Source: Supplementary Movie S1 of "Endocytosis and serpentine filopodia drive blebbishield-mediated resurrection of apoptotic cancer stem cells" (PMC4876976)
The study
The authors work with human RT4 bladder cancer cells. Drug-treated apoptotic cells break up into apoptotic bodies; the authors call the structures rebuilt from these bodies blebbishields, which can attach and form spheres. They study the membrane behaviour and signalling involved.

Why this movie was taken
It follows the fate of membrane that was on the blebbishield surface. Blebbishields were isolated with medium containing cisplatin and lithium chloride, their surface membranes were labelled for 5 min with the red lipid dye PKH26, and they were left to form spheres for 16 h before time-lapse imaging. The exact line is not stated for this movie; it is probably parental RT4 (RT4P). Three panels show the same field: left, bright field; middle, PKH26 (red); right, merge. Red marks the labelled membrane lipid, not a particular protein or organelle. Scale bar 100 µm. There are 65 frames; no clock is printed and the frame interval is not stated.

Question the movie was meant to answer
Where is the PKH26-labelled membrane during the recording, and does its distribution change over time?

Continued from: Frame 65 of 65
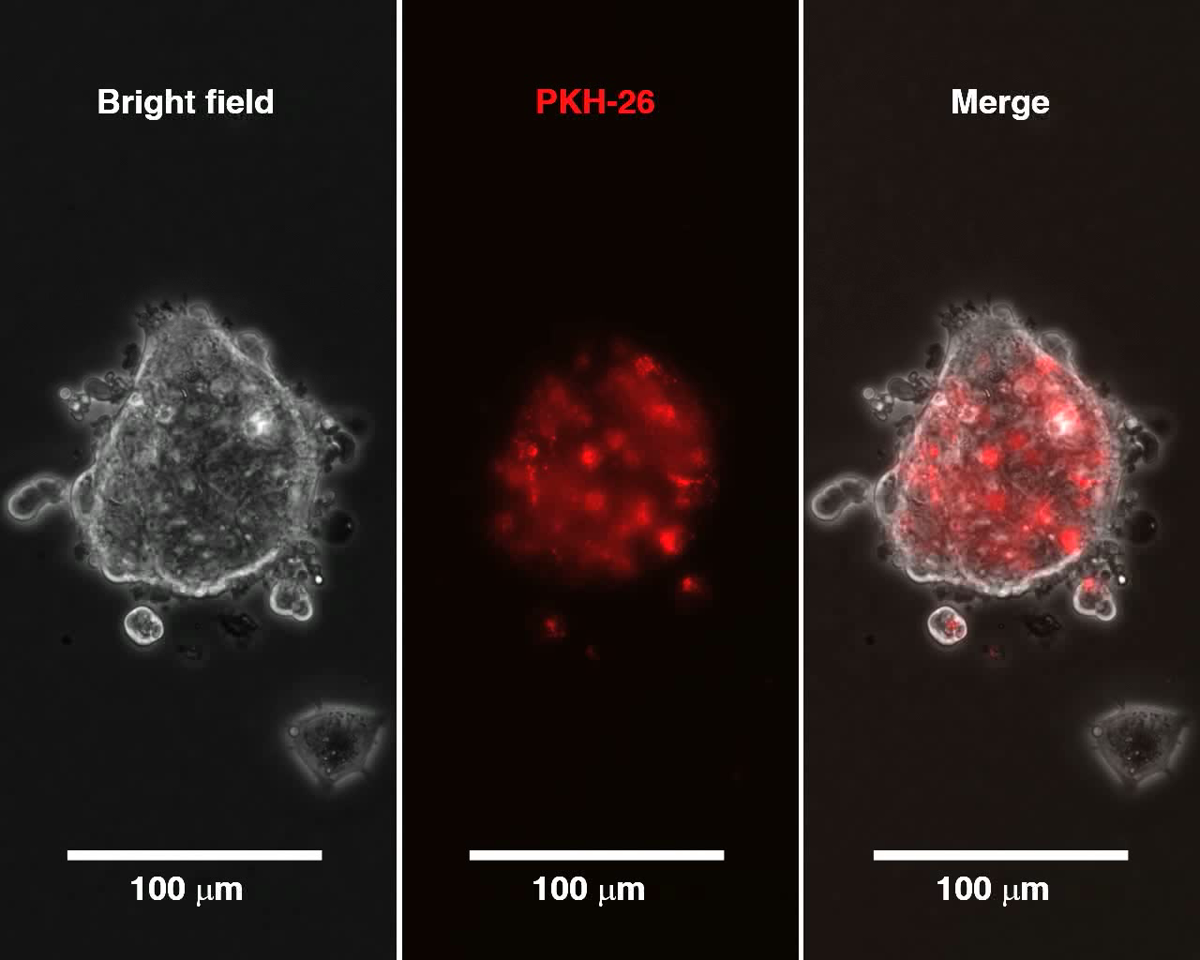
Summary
Blebbishields, rebuilt from apoptotic RT4 cells, have packed into a sphere about 100 µm across whose surface keeps reshaping while most of its older, PKH26-labelled membrane lipid moves more slowly. Frame numbers stand in for time, because no interval is given. At frame 1 the label already lies in patches and puncta rather than an even coat. Blebs swell and collapse within one to a few frames throughout, probably through cortical detachment and actomyosin recovery. Between frames 1 and 16 the broad patches rearrange into more rounded, scattered ones, and around frames 24–25 the sphere draws in a corner and becomes rounder. Several patches stay recognisable, including a central one throughout, but the largest, near the flank, pinches in two by frame 48 and breaks into small granular pieces by 58. A labelled body, probably one that had been shifting along the flank since about frame 12, leaves it at frames 29–31 and later returns close to the sphere. A second stands clear by frame 57. Bodies without obvious dye also extend or drift away at frames 59–65. By frame 65 the sphere persists, with dimmer label, which bleaching or focus could explain.

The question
The movie answers this partly. The labelled lipid lies mainly in discrete patches and puncta within the sphere's outline, not as a continuous rim, from frame 1 onward. Its distribution does change: patches rearrange between frames 1 and 16, dye appears on the flank around frames 12–28, labelled bodies separate by frames 31 and 57, and the largest patch disperses around frames 48–58. Other change inside is slower later on (frames 33, 50, 65). This fits internalised membrane, but widefield imaging cannot distinguish vesicles from buried labelled blebbishields or overlying surface. Burial is a real alternative, because in earlier work blebbishields fuse with each other to form spheres (PMC4979437). Any uptake from the surface probably happened during the unrecorded 16 h, so the movie does not show it. Brightness changes are unreliable because the background also varies.

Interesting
First, the sphere releases labelled bodies about 15 µm across (frames 29–31 and 51–57). They could be blebbishields or cells escaping to seed new spheres, or dying fragments. Separation is fairly certain for the second, but hidden tethers and viability are not settled. Confocal imaging with viability and caspase reporters, then culture of isolated bodies, would test this.

Second, many blebs show little dye, and the first released body keeps its label in one lobe (frames 45–65). Bleb membrane may come from unlabelled stores while labelled vesicles are held back. I am moderately confident of the pattern, less of the cause, since thin labelled membrane could be too faint. A second surface dye added during imaging, with endosome markers, would test this.

Third, the largest patch breaks up as a refractile body that lay over it moves away and a patch near the body's new position brightens (frames 46–58). Label may travel with a cell moving within or over the sphere, or the body may only brighten what lies beneath. I am confident of the break-up, not of the cause; confocal stacks with a nuclear marker would tell.

Fourth, the neighbouring unlabelled cell repeatedly blebs, then remains spread without a large bleb at the end (frames 16, 33, 65). It may be recovering from stress. This is speculative from one cell; longer imaging with myosin inhibition and caspase reporters would help.

